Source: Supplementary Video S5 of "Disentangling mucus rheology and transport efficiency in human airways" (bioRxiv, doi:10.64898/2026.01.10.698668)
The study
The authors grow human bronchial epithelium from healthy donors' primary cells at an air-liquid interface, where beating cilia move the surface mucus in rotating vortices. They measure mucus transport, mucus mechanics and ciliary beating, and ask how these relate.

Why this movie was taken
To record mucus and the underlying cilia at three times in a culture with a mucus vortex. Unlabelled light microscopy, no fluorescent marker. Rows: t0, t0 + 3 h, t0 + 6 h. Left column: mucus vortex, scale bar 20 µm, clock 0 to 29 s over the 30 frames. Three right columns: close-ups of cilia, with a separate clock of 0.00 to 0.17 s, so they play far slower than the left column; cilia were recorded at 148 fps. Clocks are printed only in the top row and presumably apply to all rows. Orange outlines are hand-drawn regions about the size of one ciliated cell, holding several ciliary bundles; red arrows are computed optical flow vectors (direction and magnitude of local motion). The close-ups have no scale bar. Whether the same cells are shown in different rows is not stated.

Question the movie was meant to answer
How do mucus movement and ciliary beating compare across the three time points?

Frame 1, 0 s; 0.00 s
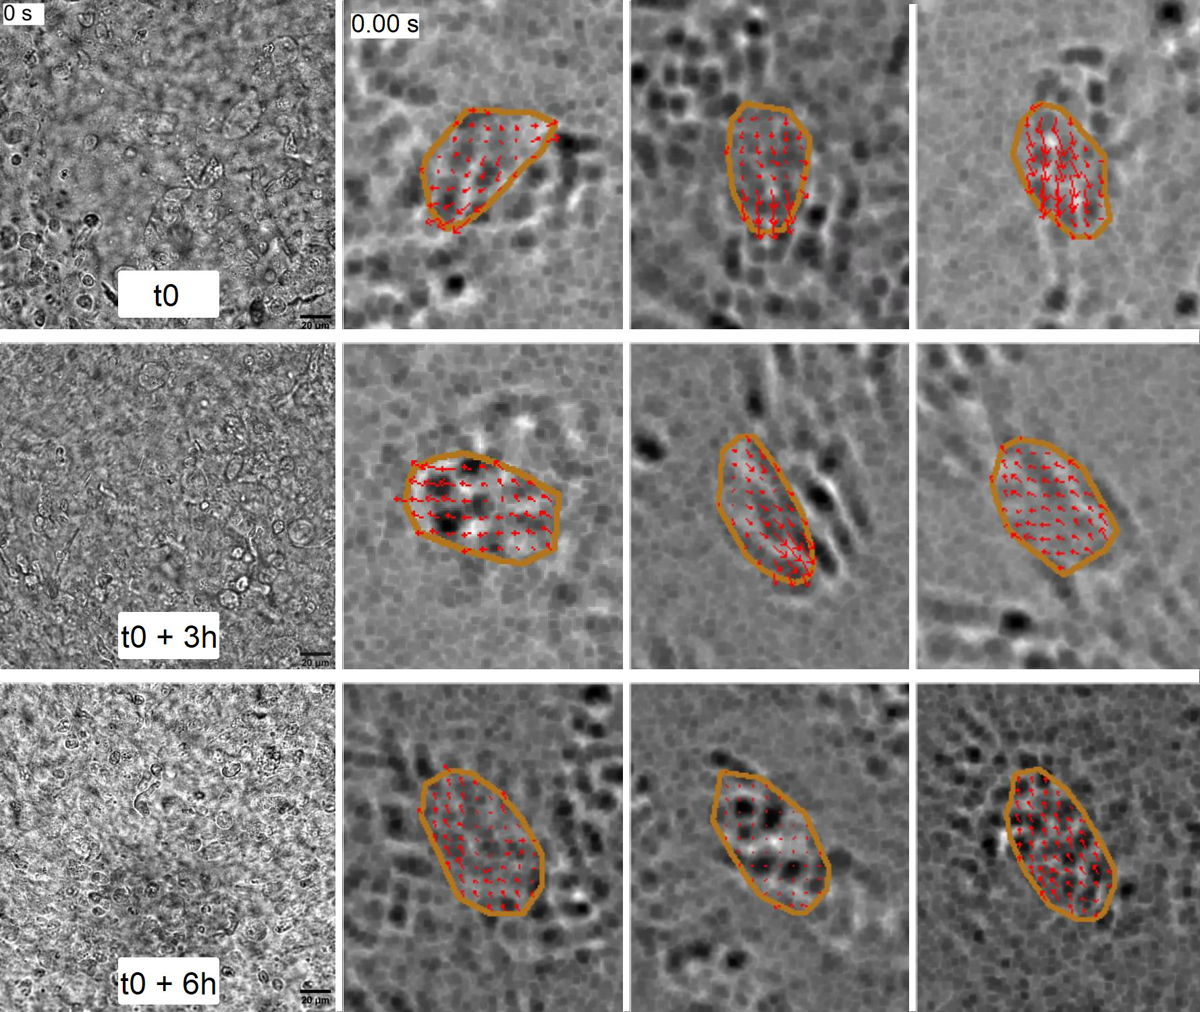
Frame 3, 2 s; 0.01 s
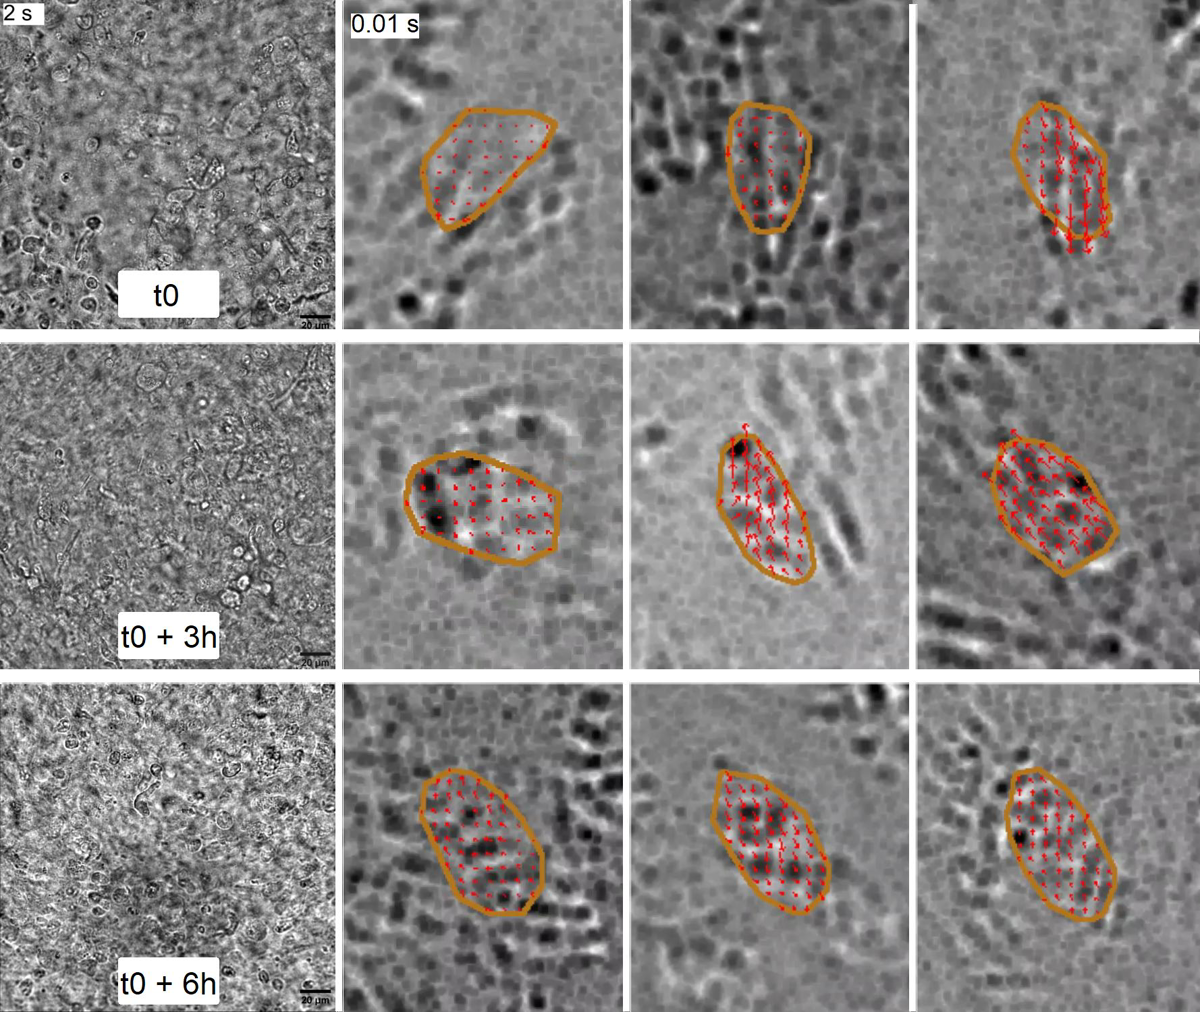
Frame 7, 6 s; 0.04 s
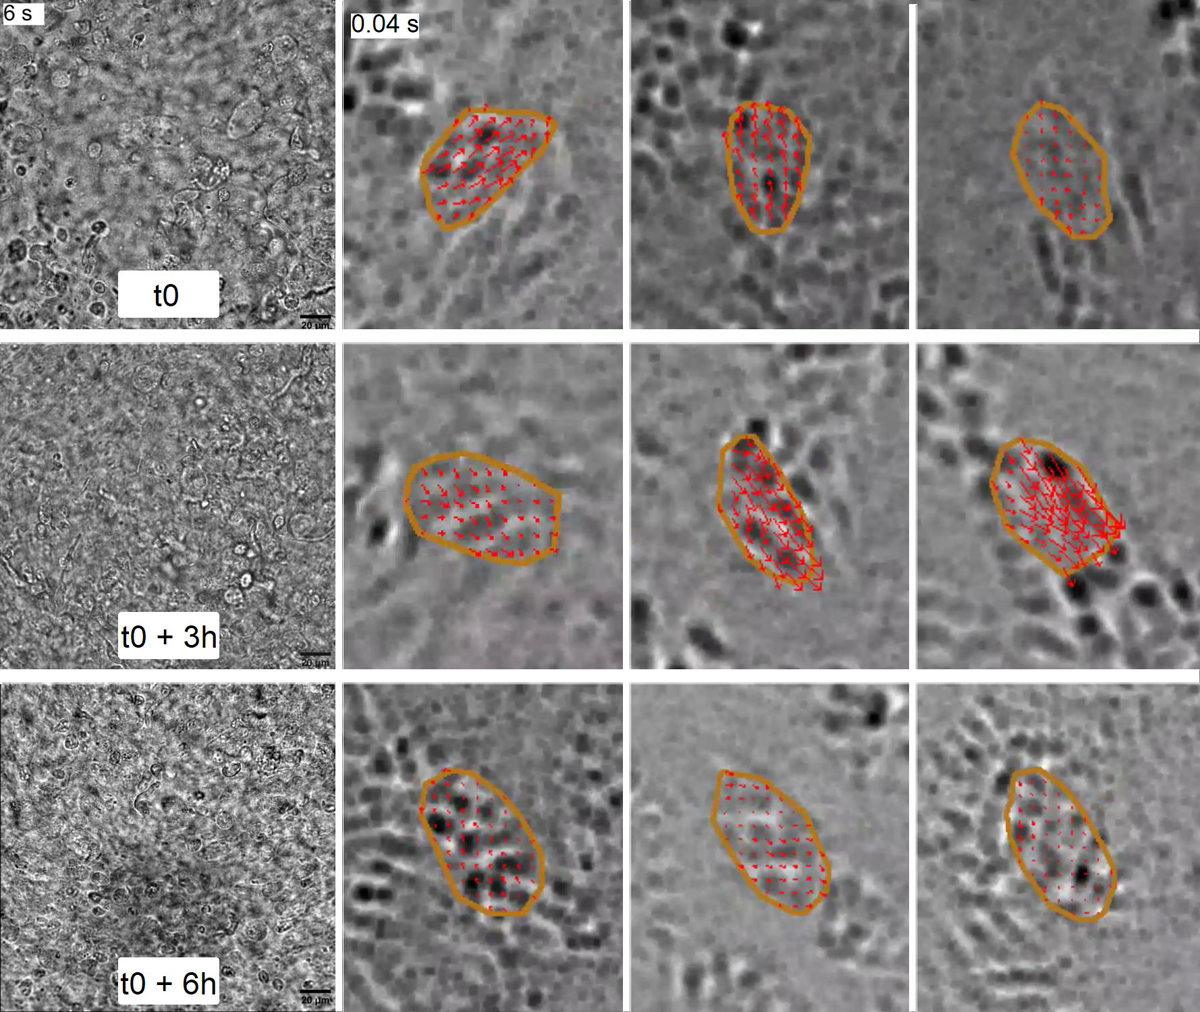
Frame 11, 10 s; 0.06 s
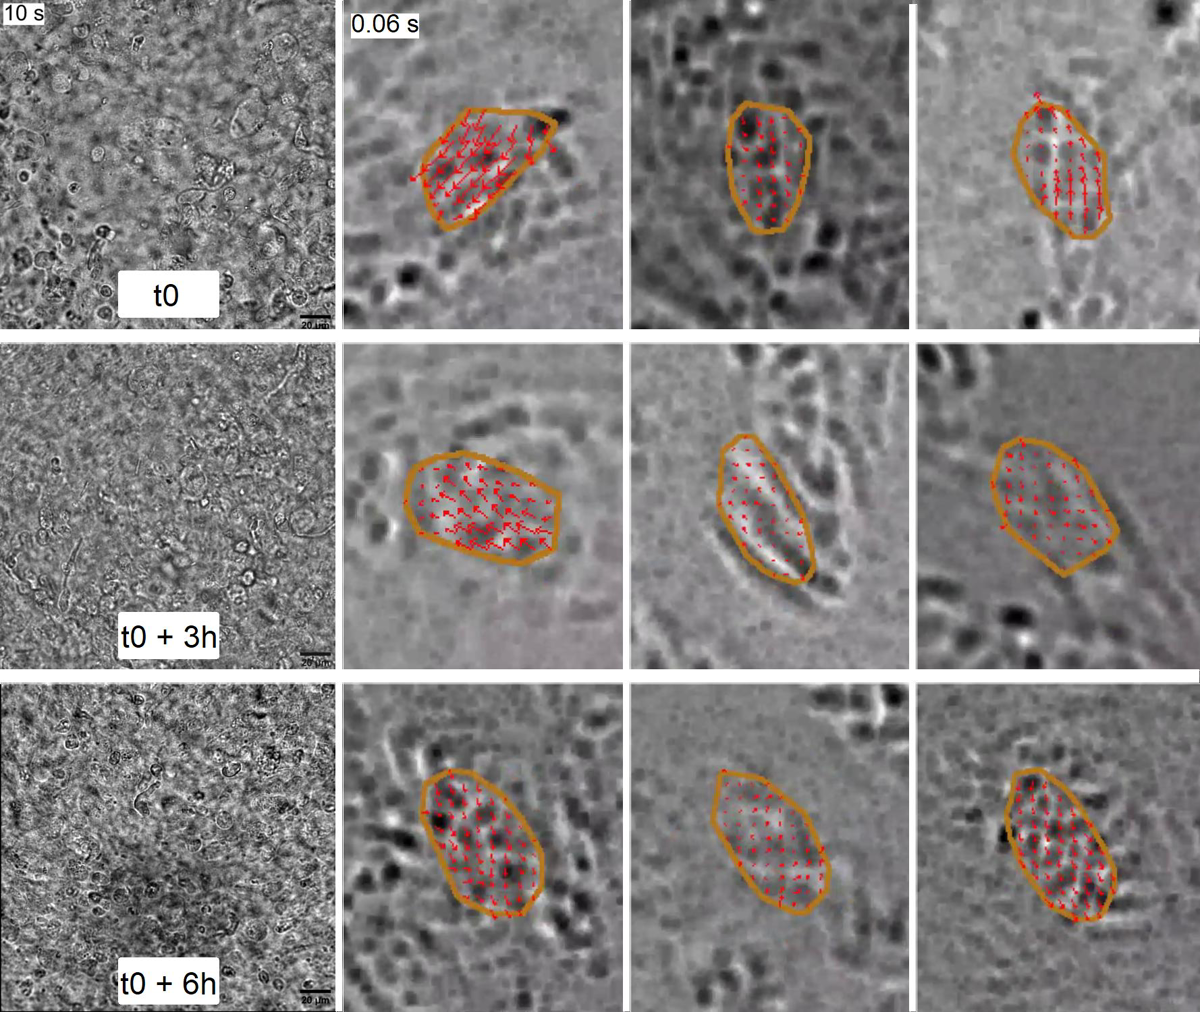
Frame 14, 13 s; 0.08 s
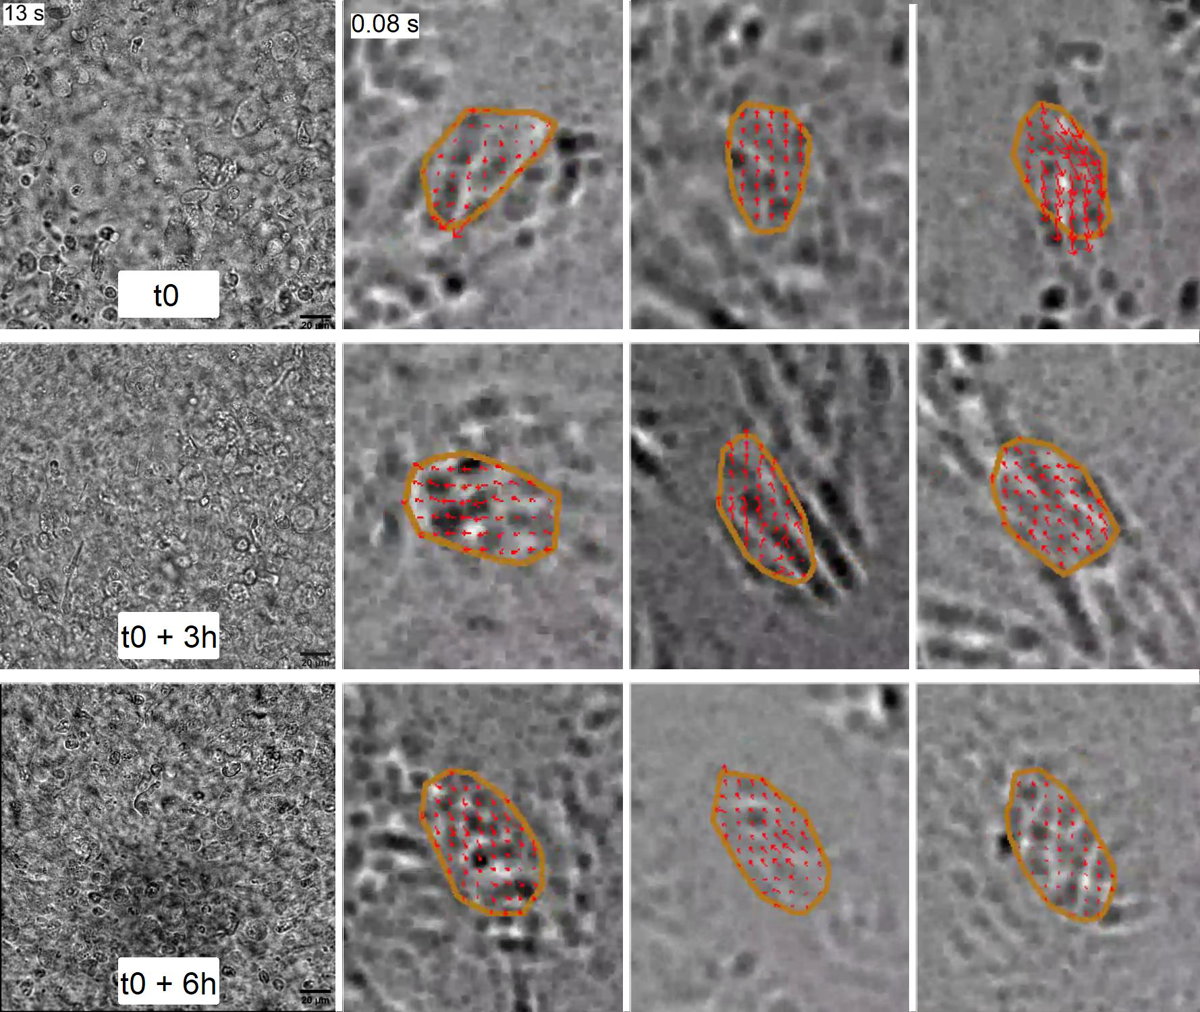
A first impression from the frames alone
Rotation rate is unchanged from t0 to 3 h, then lost by 6 h, as if a threshold were crossed. Frames: t0 and 3 h mucus each turn about 14° in 29 s in the same sense as a nearly solid disc, while 6 h is almost static. Inference: gradual drying or thickening with a proportional response would be expected to slow the vortex by 3 h. Equal rates followed by arrest fit a yield, jamming or anchoring transition. Solid-disc rotation itself suggests a gel that distributes the ciliary forces as a global torque, so anchoring at one place could stop the whole sheet. Only three time points exist.

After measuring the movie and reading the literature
Mucus movie contradicts plotted 3-hour slowdown; clock suspect
In this one movie the airway mucus turns by the same angle at the start and three hours later and is stopped at six hours, but the paper's own graph shows half speed at three hours, so the equal rates are more likely an effect of how the movie was timed, which could not be tested directly, than a sudden jamming of the mucus.

Cilia on cultured human bronchial epithelium turn the mucus above them like a slow record. Video S5 shows one vortex at t0, 3 h and 6 h. The first reader saw equal turning at t0 and 3 h, then arrest, and proposed yielding, jamming or anchoring. The decisive test, the true frame interval of each mucus clip, cannot be run from the pixels.

The description holds for the 3 clips as displayed. Debris followed for 28 frame steps turns 13.6° at t0 and 13.5° at 3 h, with overlapping confidence intervals. A separate fit gives -0.48 and -0.50 deg/s. At 6 h debris moves about 0.4 pixel in 29 s. Epithelium seen through the mucus drags naive tracking towards zero, so the stationary layer was removed; synthetic rotations were then recovered within about 1%. Rotation is nearly, not perfectly, rigid, and the t0 clip slows slightly and its centre wanders. The stationary layer shows that t0 and 3 h are the same epithelial patch, filmed 28° rotated, though the fitted vortex centre lies about 75 µm apart. The 6 h field could not be matched.

The interpretation is not supported. Fig. 5F plots about 0.005, 0.0023 and 0 rad/s for a single vortex: half speed at 3 h. As clocked, the movie gives 0.0085 and 0.0084. Both moving rows disagree, by about 1.7-fold and 3.7-fold, so one wrong clock for all rows cannot explain it. The ciliary close-ups, 3 per row, follow Fig. 5G roughly: 12.3, 11.2 and 7.8 Hz at 148 fps, against about 13.1, 11.3 and 6.8. Their printed clock implies about 170 fps, not 148, so this movie's clocks are doubtful in general. My reading, an inference at about 70%, is that the mucus clips have row-specific frame spacing or are not the clips measured. A wrong figure is the main rival, since even the row carrying the clock disagrees with it.

Nothing else calls for a jump. Another time course, one vortex in Fig. 1C, slows gradually to arrest. Beat frequency, tip speed and amplitude have fallen by 3 h in Fig. 5G-I. The authors already propose a critical interfacial viscosity at arrest; what the paper lacks is a plateau before it. Drying that stops mucus while cilia still beat is published for sheep trachea (PMC7966670), and rigid rotation for human cultures (PMC5799192).

What survives is a movie-figure inconsistency in one video. Its cause is untested, and pinning or jamming was never filmed.

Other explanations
(a) Equal rates are real and Fig. 5F is wrong or from another clip or period: about 25%. For: direct movie; the static background matches between t0 and 3 h after a 28° rotation (ncc 0.55 against a median of 0.165, scale 1.00), so the same epithelial patch was filmed. Against: Fig. 5F, the text, manual tracking of at least 5 debris per vortex. Even if real, 3 time points cannot separate a threshold from steep continuous slowing between 3 and 6 h.
(b) True yield, jamming or anchoring arrest after a plateau (the first reader's mechanism): about 5%. For: equal angles. Against: Fig. 1C decline; beat frequency, tip speed and amplitude already lower at 3 h (Fig. 5G-I). Untested: no pinning site, stick-slip or intermediate time is filmed.
(c) 6 h is a different field: not excluded; its static pattern matches neither other panel, but stopped mucus may hide the epithelium. Fig. 5F independently gives 0.
(d) Different fields at t0 and 3 h: rejected by the rotated match.
(e) Tracking lock to the background: rejected by the synthetic control.

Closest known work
Nearest: PMC7966670 (opened by passages), sheep trachea in room air. Same: drying nearly stops mucus while cilia still beat at about 6-7 Hz; transport falls before beating; a minimum of about 6 Hz is inferred for transport. Differs: tissue, linear transport, seconds not hours, no plateau and no jamming claim in the passages read.
PMC5799192 (opened by passages), human bronchial cultures: patches rotating as a rigid body at constant angular velocity for over 24 h. Same: vortex, rigid rotation. Differs: no arrest in the passages read.
Not opened, listings only: PMC4975472 (swirling mucus model), PMC9060506 (elastic strands in CF pigs).
Left as new: no biology; only the mismatch between Video S5 and Fig. 5F.

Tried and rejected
Naive tracking without background removal: biased to zero. Unrotated same-field match t0/3 h: negative, positive once rotation was allowed. 6 h field match: negative and uninformative. Brightness as an independent clock: no timing signal. S3 right panel: fit depended on starting guess, not used; one S2 start also mis-locked in its first pair. One script gave no output, rerun lighter.

